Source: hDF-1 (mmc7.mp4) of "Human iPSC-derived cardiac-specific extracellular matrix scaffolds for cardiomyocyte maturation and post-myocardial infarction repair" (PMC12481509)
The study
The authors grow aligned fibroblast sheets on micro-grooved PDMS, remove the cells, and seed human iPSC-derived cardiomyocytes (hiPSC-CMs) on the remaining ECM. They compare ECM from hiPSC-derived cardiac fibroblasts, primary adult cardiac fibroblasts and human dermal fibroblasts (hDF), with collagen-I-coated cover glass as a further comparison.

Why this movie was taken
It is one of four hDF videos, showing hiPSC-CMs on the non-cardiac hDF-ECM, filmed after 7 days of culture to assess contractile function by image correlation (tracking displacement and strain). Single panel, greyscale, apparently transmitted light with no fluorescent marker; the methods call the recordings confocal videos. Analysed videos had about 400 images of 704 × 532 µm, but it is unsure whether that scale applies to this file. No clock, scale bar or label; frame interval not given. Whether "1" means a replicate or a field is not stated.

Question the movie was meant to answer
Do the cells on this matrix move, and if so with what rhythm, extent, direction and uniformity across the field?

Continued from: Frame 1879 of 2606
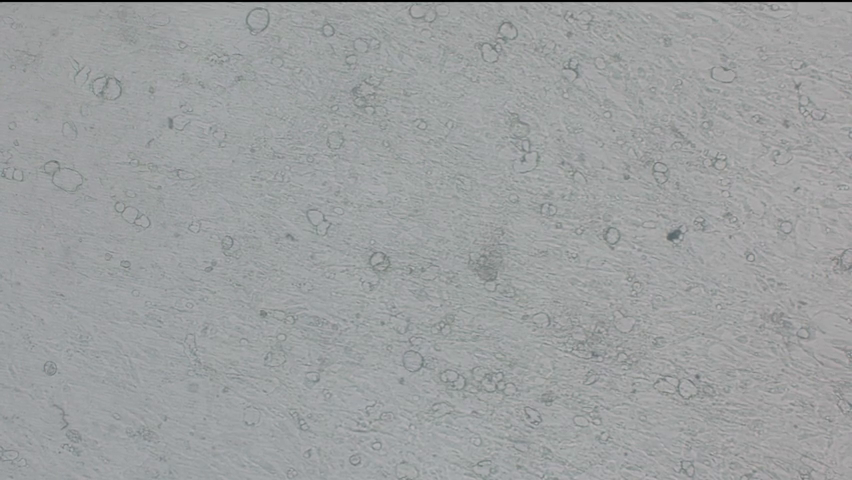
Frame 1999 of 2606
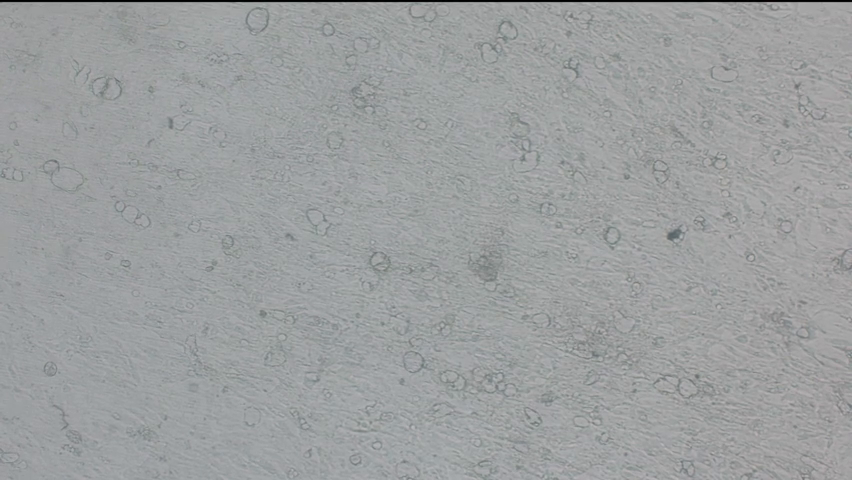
The cardiomyocyte layer contracts three times over these 4 to 5 seconds, with onsets close to frames 1896, 1946 and 1996, and frame 1999 catches it close to full contraction. At this moment the cleft round cell and the large round cell are about 0.6% further apart than at rest, the granular clump and vesicle cluster about 0.4%, and the divided oval body and its round neighbour almost 1%.

Movement around the granular clump is therefore part of the field-wide beat. Whether the clump itself is a contracting aggregate of cardiomyocytes or is carried by the sheet cannot be told from its motion. Most gaps that open run across the streaks, so the layer between these bodies is being stretched, presumably by stronger patches shortening on either side. The cycle remains about 50 to 55 frames.

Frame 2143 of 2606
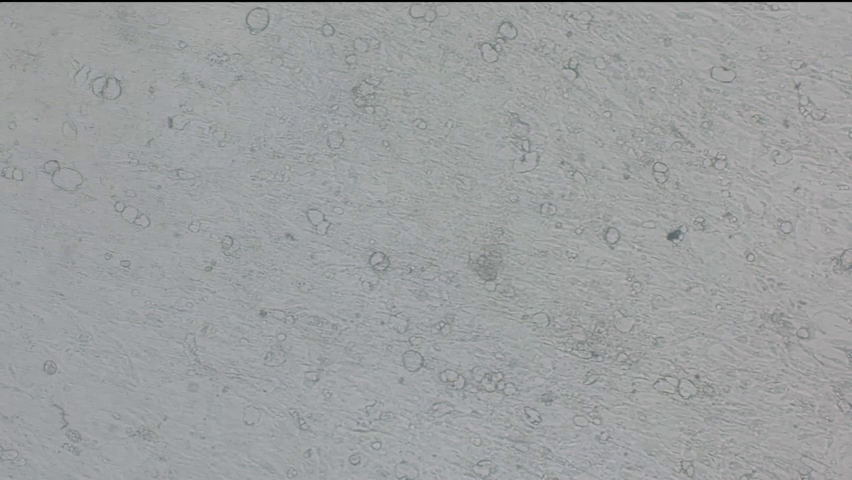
The cardiomyocyte layer finishes relaxing from the contraction caught at the start of this stretch, beats twice more with onsets close to frames 2046 and 2101, and is at rest again by frame 2143. The cleft round cell, granular clump, large round cell and vesicle cluster return to their resting spacing after each.

The intervals of about 50 and 55 frames keep the slow rhythm. With some 15 frames of strong contraction in each cycle, the sheet spends roughly 70% of the time relaxed or nearly so; in working heart muscle such pauses allow calcium stores to refill, and here they probably do the same. The large round cell and the cleft round cell keep their outlines while the ground beneath them stretches by about half a percent, so they probably ride on the sheet and do not themselves set the beat.

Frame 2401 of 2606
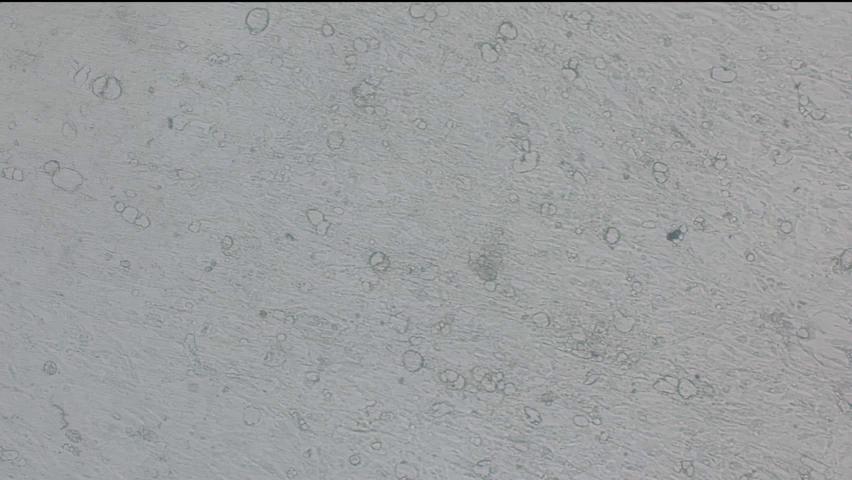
The cardiomyocyte layer beats five more times, with onsets close to frames 2146, 2201, 2251, 2301 and 2351, and frame 2401 catches it at the end of diastole. The cycle is again 45 to 55 frames, about 1.7 to 2.1 seconds at ordinary video rates.

With over nine-tenths of the movie passed, the beats are as large as at the start and the landmarks rest at the same spacing, to within about 0.1%. The cardiomyocytes therefore keep generating similar force against a similar elastic load, with no progressive pull on the dermal matrix and no loosening from it. Landmark spacings change by about 1% or less, small enough to miss by eye yet regular in every cycle. Whether that modest shortening reflects immature myofibrils, a stiff support resisting them, or patches pulling against each other cannot be separated here.

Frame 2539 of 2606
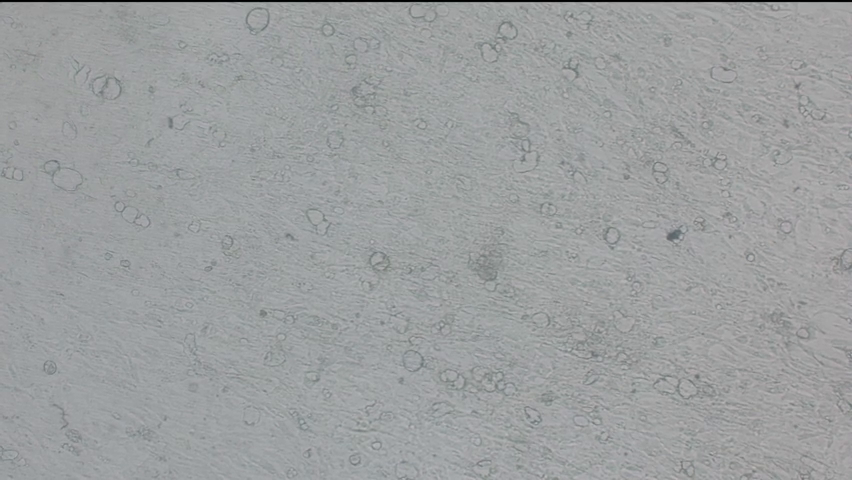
The cardiomyocyte layer contracts three times in this stretch, with onsets close to frames 2406, 2451 and 2506, and has returned to rest by frame 2539. At each beat the divided oval body beside the dark clump moves away from the vesicle cluster, mostly across the streaks, and then comes back.

The rhythm of about 45 to 55 frames per beat has thus held across almost the whole movie, apart from two short cycles near frames 651 to 721. A single leading pacemaker with well-coupled followers explains that regularity and the field-wide onset most simply. The direction is less simple: bodies move differently in different places, largely across the streaks, so the sheet does not shorten uniformly along one axis. Streaked texture is harder to track along its length than across it, which may exaggerate that. Blaming or crediting the dermal matrix would need the matched cardiac-ECM fields.

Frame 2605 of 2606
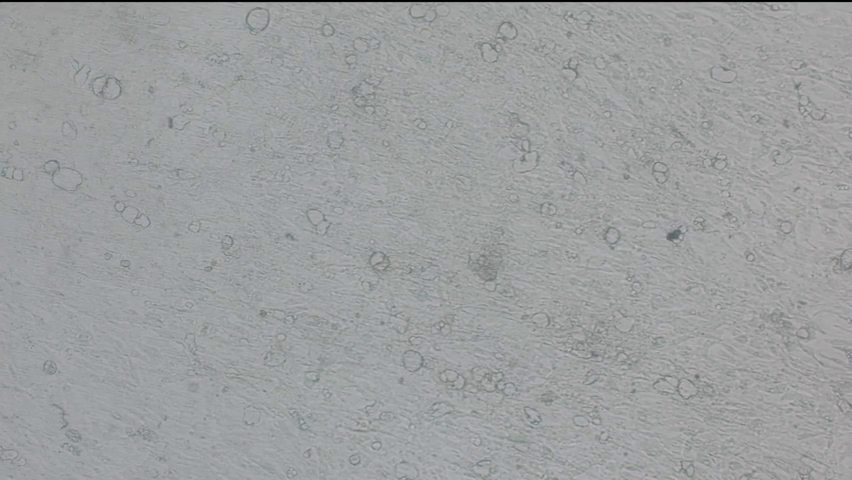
The cardiomyocyte layer delivers its last beat of the movie, with onset close to frame 2556, and is at rest by frame 2605. The dark clump, the divided oval body and the granular clump return to their resting spacing, so cells and matrix have again recoiled fully.

That makes 51 beats, on average one every 50 to 51 frames, or about 29 to 36 per minute if playback is real-time at 24 to 30 frames per second. The layer carries no marker, but abrupt, regular, self-reversing strain in all parts of the field shows that attached, contracting cardiomyocytes are present; matrix left by decellularized fibroblasts cannot twitch. How many of the streaks are muscle and how many are matrix remains open. The dermal matrix clearly permits spontaneous, coordinated beating, though one field cannot say whether it does so better or worse than cardiac matrix.

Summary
HiPSC-cardiomyocytes on matrix left by decellularized dermal fibroblasts beat spontaneously throughout this movie. In such cells an action potential admits calcium, myosin shortens the myofibrils, integrins pass force to the matrix and gap junctions spread the beat; here those steps are inferred from movement alone.

The layer rests for the first 26 frames, contracts between frames 26 and 31, and relaxes by about frame 56. It then repeats this to the end: 51 beats, on average every 50 to 51 frames. Contraction appears within about five frames and relaxation takes about 25, the asymmetry expected when calcium is released quickly and removed more slowly. Displacements are a few percent of a rounded body's diameter, so they are easy to miss by eye, but gaps between landmarks open or close with every beat. Beat size and resting layout stay constant, so there is no contracture, fatigue or detachment. Early brightening and texture gain are exposure and encoding effects.

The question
The movie largely answers this: the cells move. The rhythm is regular, about 29 to 36 beats per minute if playback is real-time at 24 to 30 frames per second, with two short cycles between frames 651 and 721. The extent is small: gaps between neighbouring landmarks change by about 0.2 to 1%, some widening (divided oval body and its round neighbour, frame 31) and others narrowing. All parts of the field reach full displacement in the same five-frame step, so the beat is synchronous to within about 0.2 seconds, too coarse to show a direction of spread. The direction of movement is not uniform: patches shorten while others are stretched, and bodies often move across the streaks, although streaked texture is poorly trackable along its length. Two further dermal-matrix fields beat at similar spacing (49 to 52 frames), one primary-cardiac-fibroblast field every 44 and one collagen field every 56; too few fields, and no known frame interval, to credit the matrix.

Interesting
First, the sheet strains as a patchwork, with some gaps opening as others close at each beat. I am confident of the pattern, unsure of its cause. Strong patches may stretch weak ones, as suggested for the centre of other hiPSC-CM sheets (PMC7511828), or attachments may differ. Calcium imaging with sarcomeric α-actinin and collagen staining on the same field would test it.

Second, the two short cycles (frames 651 to 721) may be premature firing or a shift of pacemaker, or frames lost in recording. Confidence is low; a clocked recording with voltage dye would decide.

Third, nearly the whole field also sways by a small amount about every 58 frames, out of step with the beat and somewhat more on one side. It is far weaker in the other fields examined. A separately beating area outside the field could drag the sheet, or the dish or camera may have moved. Fixed marks on the substrate and a wider field would separate these.

